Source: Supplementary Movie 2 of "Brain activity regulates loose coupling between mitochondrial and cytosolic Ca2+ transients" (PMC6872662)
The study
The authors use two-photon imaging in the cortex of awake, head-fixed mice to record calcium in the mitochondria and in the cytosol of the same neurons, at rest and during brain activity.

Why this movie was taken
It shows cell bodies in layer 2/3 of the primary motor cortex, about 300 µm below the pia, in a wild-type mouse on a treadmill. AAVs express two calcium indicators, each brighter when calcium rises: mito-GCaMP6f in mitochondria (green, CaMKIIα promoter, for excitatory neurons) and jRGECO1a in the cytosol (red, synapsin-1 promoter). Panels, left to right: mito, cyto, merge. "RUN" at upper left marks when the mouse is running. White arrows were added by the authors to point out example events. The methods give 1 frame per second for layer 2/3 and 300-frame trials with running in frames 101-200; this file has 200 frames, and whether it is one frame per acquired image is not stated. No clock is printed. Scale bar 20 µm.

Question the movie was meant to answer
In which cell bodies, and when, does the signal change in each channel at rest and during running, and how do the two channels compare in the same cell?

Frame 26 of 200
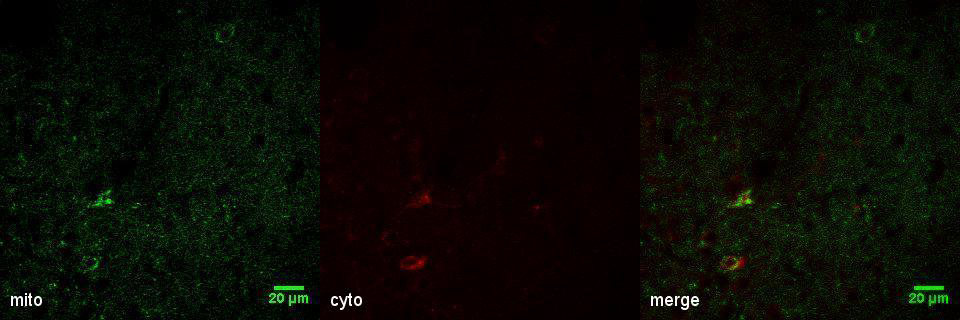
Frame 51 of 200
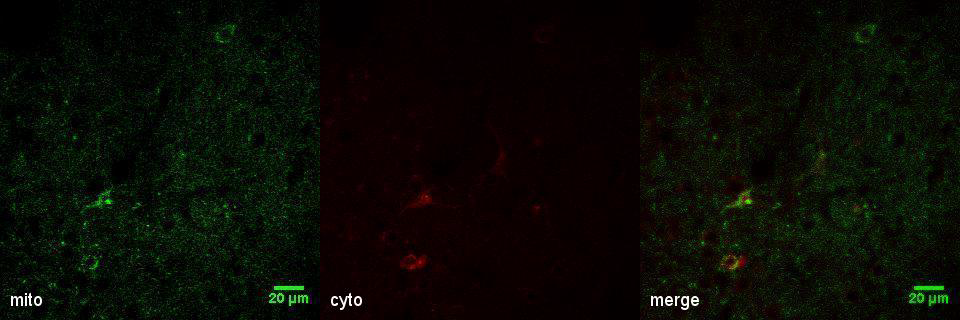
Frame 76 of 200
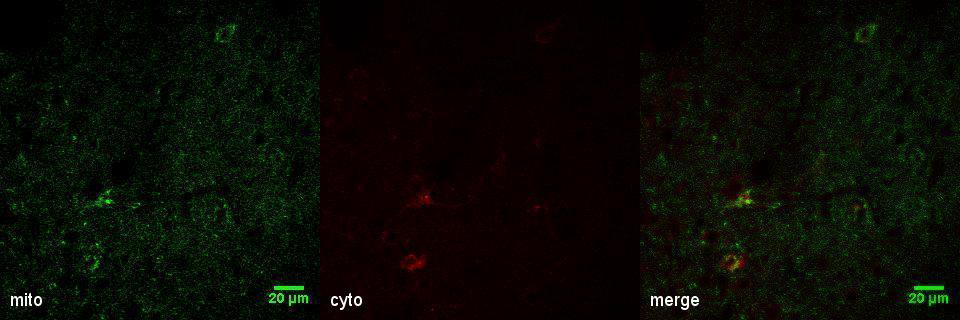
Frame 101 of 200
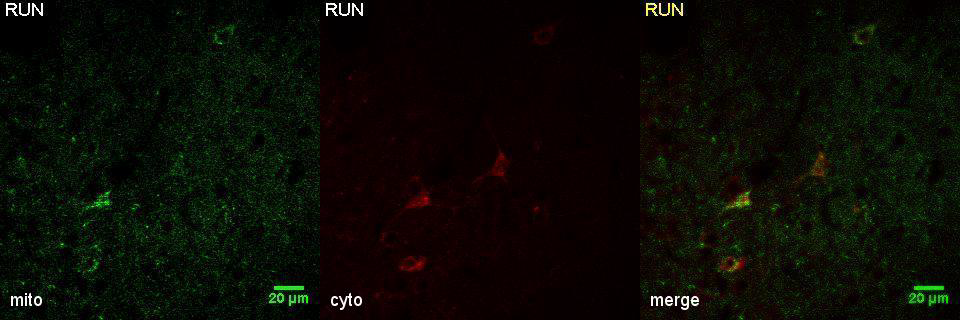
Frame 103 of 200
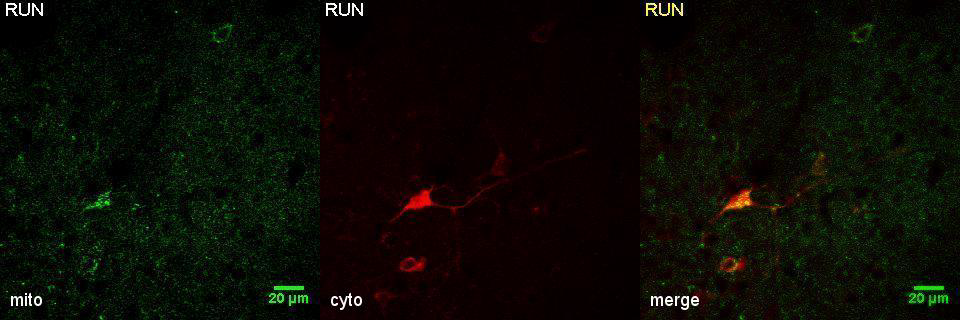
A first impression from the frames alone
Two look-alike resting bursts in one cell: the first loads its mitochondria, the second does not. At frames 29 and 86 jRGECO1a fills the same soma, ascending dendrite and basal processes in nearly the same focal view and at similar brightness. Mito-GCaMP6f rises to about twice neuropil level only after the first. This pair is cleaner than comparisons during running, because the mouse is at rest and the outlines match. More than half of the first load was still present at 86, so a loaded matrix may reduce net uptake or open a refractory period. Inference: matrix calcium, membrane potential or uniporter gatekeeping sets the gain, not cytosolic peak alone. The second burst was slightly smaller and may have been shorter, so a steep uptake threshold is a rival explanation. Loose coupling between compartments is what the experiment set out to examine; dependence on history is the added idea.

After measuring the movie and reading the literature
Second burst barely adds to loaded mitochondria
In one resting mouse neuron, a burst of activity filled the mitochondria with calcium, and a smaller, shorter burst about 56 movie frames later added little or nothing, a pattern the authors already plot for other cells.

When a neuron fires a burst, calcium rises in the cytosol and sometimes enters the mitochondria. The first reader saw two look-alike bursts in one resting cell, the first loading the mitochondria and the second not, and suggested that a loaded matrix resists further uptake.

What cannot be tested comes first. The claim needs matched bursts at different matrix loads and a sensor that does not compress; this pair (1 pair, 1 cell) offers neither, and no other movie can test it.

The difference itself is seen. The first burst raised the mitochondrial signal from neuropil level to 2.4 times neuropil, a step of 32.1 ± 1.1, and 64% of it remained before the second. The second added 3.9 ± 1.5 by one choice of windows, but between -0.6 and +5.3 across fifteen. At rest, shifts were under a pixel, outlines matched and neuropil was flat, so motion and focus do not explain it.

The bursts were not twins: the second had 92% of the peak, 75% of the integral and 4 frames at half height against 6. The simplest reading is that it was too small and short to couple well, as in the paper's averages for coupled and uncoupled somatic transients. My own test of a fixed threshold was weak, however: over this cell's five bursts, supra-threshold area ranks with the step at only 0.2-0.6.

Matrix load is the live alternative. In the top soma, three nearly matched bursts gave +18.4, then +6.9 and +6.8 from a loaded state. But a larger burst at 175 gave +25.9 from a raised level, more than the first, and in the third soma the long burst at 155-170 gave nothing from a lower level, although running degrades focus there. Sensor compression could mimic a load effect; saturation of a high-affinity mitochondrial sensor contributed to a plateau in slice work (PMC9440007). A true refractory period is unlikely: the top soma still added calcium signal in both later matched bursts, the left soma stepped twice more after its first, and 6 of 10 plotted cells in Supplementary Fig. 4 step again while raised.

The authors marked the first burst with arrows at frames 30-32 and plot one step followed by a plateau through later bursts in another soma and in a dendrite (Fig. 2e,f lower). They report that no single attribute of the cytosolic burst decides coupling. What I read does not test pre-burst matrix load.

My judgement: a real but ordinary example of the paper's own result. Cause and mechanism are untested, and I claim nothing beyond the cells counted.

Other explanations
1) Matrix load reduces the next net increment, by biology or by sensor compression: about 30% together. For: step falls with pre-burst mito level, rho -0.7 in this cell (5 bursts) and -0.8 in the top soma (4 bursts), each driven mainly by the empty-matrix burst; top-soma matched bursts (peak/integral/FWHM 56/304/5, 56/299/4, 58/295/4) gave +18.4, +6.9, +6.8 from 13.5, 28.0, 31.9. Against: the top-soma burst at 175 (66/367/5) gave +25.9 from 21.4, more than the first from 13.5; the 155-170 burst gave none from a lower level; here the second burst reached only 26.4 against 33.1 earlier, so the sensor was not at its ceiling. Caveat: the first top-soma burst has only 2 pre-burst frames, and 175 is during running with field correlation 0.85. PMC9440007 shows high-affinity mito-sensor saturation contributing to a plateau.
2) True refractory period after loading: about 5%. Against: 2 of 2 further matched bursts in the top soma still add; the left soma adds +27.3 and +23.8 in never-saturated green pixels after its first +36.5, then -1.0 (its red is partly saturated); in Supp Fig 4, 6 of 10 cells (1, 2, 5, 7, 9, 10) have a further arrowed step while raised, by eye.
3) Probabilistic gating or CaMKII state (the authors' account): about 17%. Compatible, untestable here.
4) Focus or motion: under 3%. Rest shifts ≤0.7 px, outlines match, neuropil flat.

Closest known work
Nearest: PMC6872662 (the source, opened): same pattern plotted in Fig 2e,f lower and reported as loose coupling. Left as new: only the question whether prior matrix load trims the next step. PMC9440007 (opened at passages): slice pyramidal neurons, apparent firing-frequency threshold for mito uptake and sensor saturation contributing to a plateau; differs in evoked trains, and no matched pair about a minute apart in the passages read. PMC8906805 (opened at passages): mitochondrial signals amplified with firing frequency in cortical slices; no refractory test in the passages read. PMC8437439 (not opened, abstract opening only): MICU-dependent gating of the uniporter.

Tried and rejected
Threshold as sole predictor: my earlier reading gave it 60%; a sweep of levels gave rho 0.2-0.6 over 5 bursts, so it was lowered to 45%. Integral alone: rejected by 155-170. Firm size for the second step: rejected, since windows give -0.6 to +5.3. Linear baseline from 60-80 gives a residual of +10.9, judged an unsafe extrapolation. Bleed-through and lateral shift at rest: rejected. First ROIs for the top soma (43 px) and Movie 1 (arrow contamination) were replaced. Literature searches for a matrix-load refractory period in neurons returned nothing closer.

